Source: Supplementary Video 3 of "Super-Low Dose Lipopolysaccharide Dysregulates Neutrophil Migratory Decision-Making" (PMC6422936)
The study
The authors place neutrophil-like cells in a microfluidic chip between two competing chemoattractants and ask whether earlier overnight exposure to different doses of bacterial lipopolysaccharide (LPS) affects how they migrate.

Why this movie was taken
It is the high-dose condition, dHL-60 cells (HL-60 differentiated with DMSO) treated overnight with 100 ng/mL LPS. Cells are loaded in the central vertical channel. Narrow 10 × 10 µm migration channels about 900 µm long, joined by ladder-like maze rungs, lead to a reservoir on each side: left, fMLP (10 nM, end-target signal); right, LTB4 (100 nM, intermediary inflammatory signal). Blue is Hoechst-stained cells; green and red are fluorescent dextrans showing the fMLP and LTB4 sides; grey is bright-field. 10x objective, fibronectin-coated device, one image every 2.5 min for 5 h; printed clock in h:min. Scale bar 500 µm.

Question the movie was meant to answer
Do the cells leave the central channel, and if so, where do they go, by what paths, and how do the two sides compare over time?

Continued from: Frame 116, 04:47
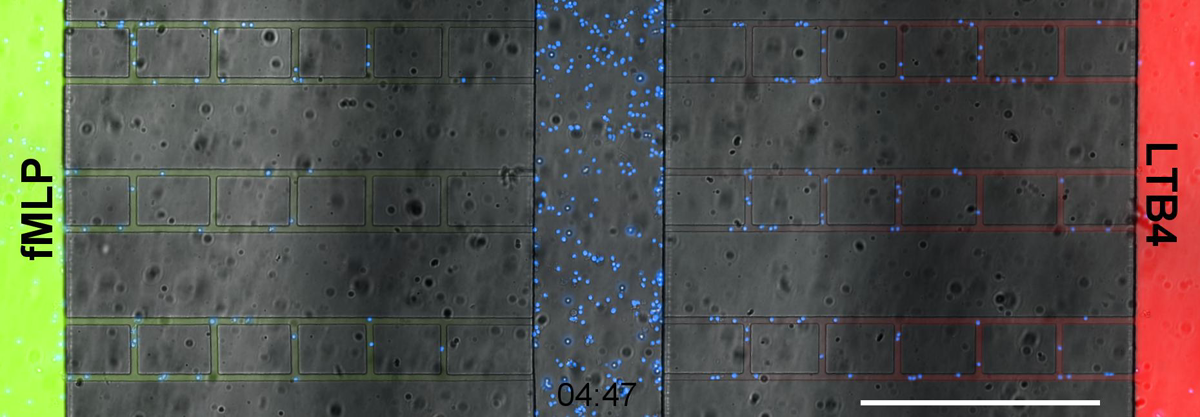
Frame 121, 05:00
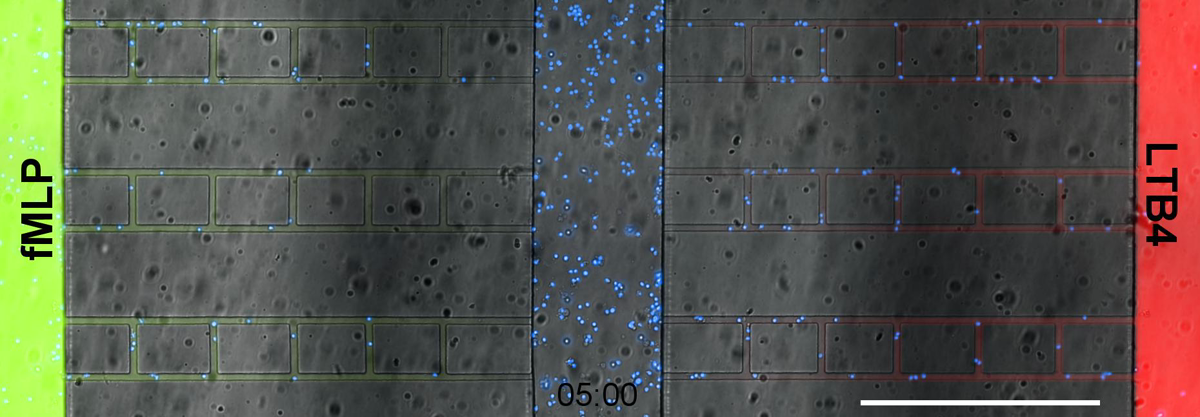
The dHL-60 cells end the five hours with little motility left: about three-quarters of ladder cells barely move, and most look round rather than elongated. Movement is now local, with no new burst into either reservoir. In the lowest fMLP ladder, the cell that had crawled back finishes crossing the innermost rung and turns toward fMLP again in the lower channel. Its retreat was therefore temporary, so lasting desensitisation or capture by LTB4 now looks unlikely for that cell.

In the middle LTB4 ladder, cells clear the top of the first rung and spread along the upper channel toward LTB4, while the pair in mid-rung stays put. Those two probably lack effective polarity, since their path is open. In the top ladder, the front three cells pass the second junction and reach about 50 µm beyond it by about 04:55, then draw back to it by 05:00, one entering the rung; the group behind does not follow. Cells still occupy LTB4 channels near the mouths.

Refractile cells and the wall cluster persist centrally. High-dose LPS thus leaves bidirectional migration, with completed arrivals strongly favouring fMLP and a late loss of movement on both sides; whether LPS altered either requires the other doses.

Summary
Neutrophil-like dHL-60 cells probably sense fMLP through FPR1 and LTB4 through BLT1, with Gi signalling driving actin protrusion at the front and myosin contraction behind. After overnight high-dose LPS they remained motile. A few already occupied the channel mouths at 00:00, and by 00:27 cells were crawling outward both ways, with leaders averaging roughly 15 µm/min. By 00:50 the fMLP ladders held about 82 cells against 49. Leaders reached the fMLP reservoir around 00:57 and the LTB4 exit around 01:07. Typical steps were similar on both sides (8-9 µm/min), so the sides differed more in recruitment and completed arrivals than in crawling speed.

The ladders were balanced by about 01:45, and from about 02:30 the LTB4 ladders held one and a half times as many cells. Meanwhile motility ran down everywhere, to about 4 µm/min by 02:52 and 1-2 µm/min after 04:00, in both ladders and in the fMLP reservoir. Ladder numbers barely changed after 02:30. A central patch gathered near 02:07, moved to the LTB4 wall by 03:00-03:05 and did not clearly grow. By 05:00 movement was mostly local, and many cells, some refractile and fixed, remained central.

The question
The dHL-60 cells do leave the central channel, in both directions, but many remain at 05:00, probably partly because more arrive along it from outside the view. They crawl along the channels and often turn through rungs; a few reverse temporarily. Transit favours fMLP until about 01:30, is balanced around 01:45-02:00, and favours LTB4 from about 02:15. Completed arrivals strongly favour fMLP: about two dozen at 01:27 and four dozen by 02:00, against one or two and about three toward LTB4, which never visibly held more than about ten.

The movie answers where and how they go clearly, but the comparison only partly. Counts are approximate, cells can leave view, early loading favoured fMLP, an object lodged near the uppermost fMLP exit held cells up, and the attractant doses differ. In the companion movies, one per condition, the early ladder ratio (fMLP to LTB4, 00:30-01:00) is about 1.5 untreated and 0.6 after 1 ng/mL LPS, against 1.7 here. A follow-up paper gives overall ratios of about 10 at high dose and 0.87 at super-low dose (PMC7940759). In other neutrophils LPS raised surface FPR1 and lowered the LTB4 receptor through p38 (PMC5342050), which would fit but is not reported here.

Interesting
1. LTB4-side cells accumulate in the ladder but seldom arrive (02:35-05:00). They entered later, so many probably lost motility before finishing; BLT1 may also sustain migration poorly, or opposing fMLP may hold cells back. I am sure of the pattern, moderately confident of the timing explanation. Track individual cells with LTB4 alone, swapped sides and FPR1 or BLT1 blockade, and compare cells by entry time.

2. Cells stop with open channel ahead, as did the mid-rung pair in the middle LTB4 ladder, and slowing is equal on both sides and in the fMLP reservoir. The untreated and 1 ng/mL movies slow just as much, so high-dose LPS is unlikely to be the cause. Decaying gradients, desensitisation, energy depletion or light damage to stained cells could each do it; high confidence in the slowdown, low in the cause. Image less often, refresh the attractants mid-run, and use an actin or PI3K-activity reporter.

3. Central clusters form and disperse, and one patch moves to the LTB4 wall beside refractile, immobile cells. This could mean local LTB4 relay, LPS-induced adhesion or gathering around dying cells; low confidence in any one. Test with an LTB4-synthesis inhibitor, β2-integrin blockade and a death dye, with untreated cells as controls.

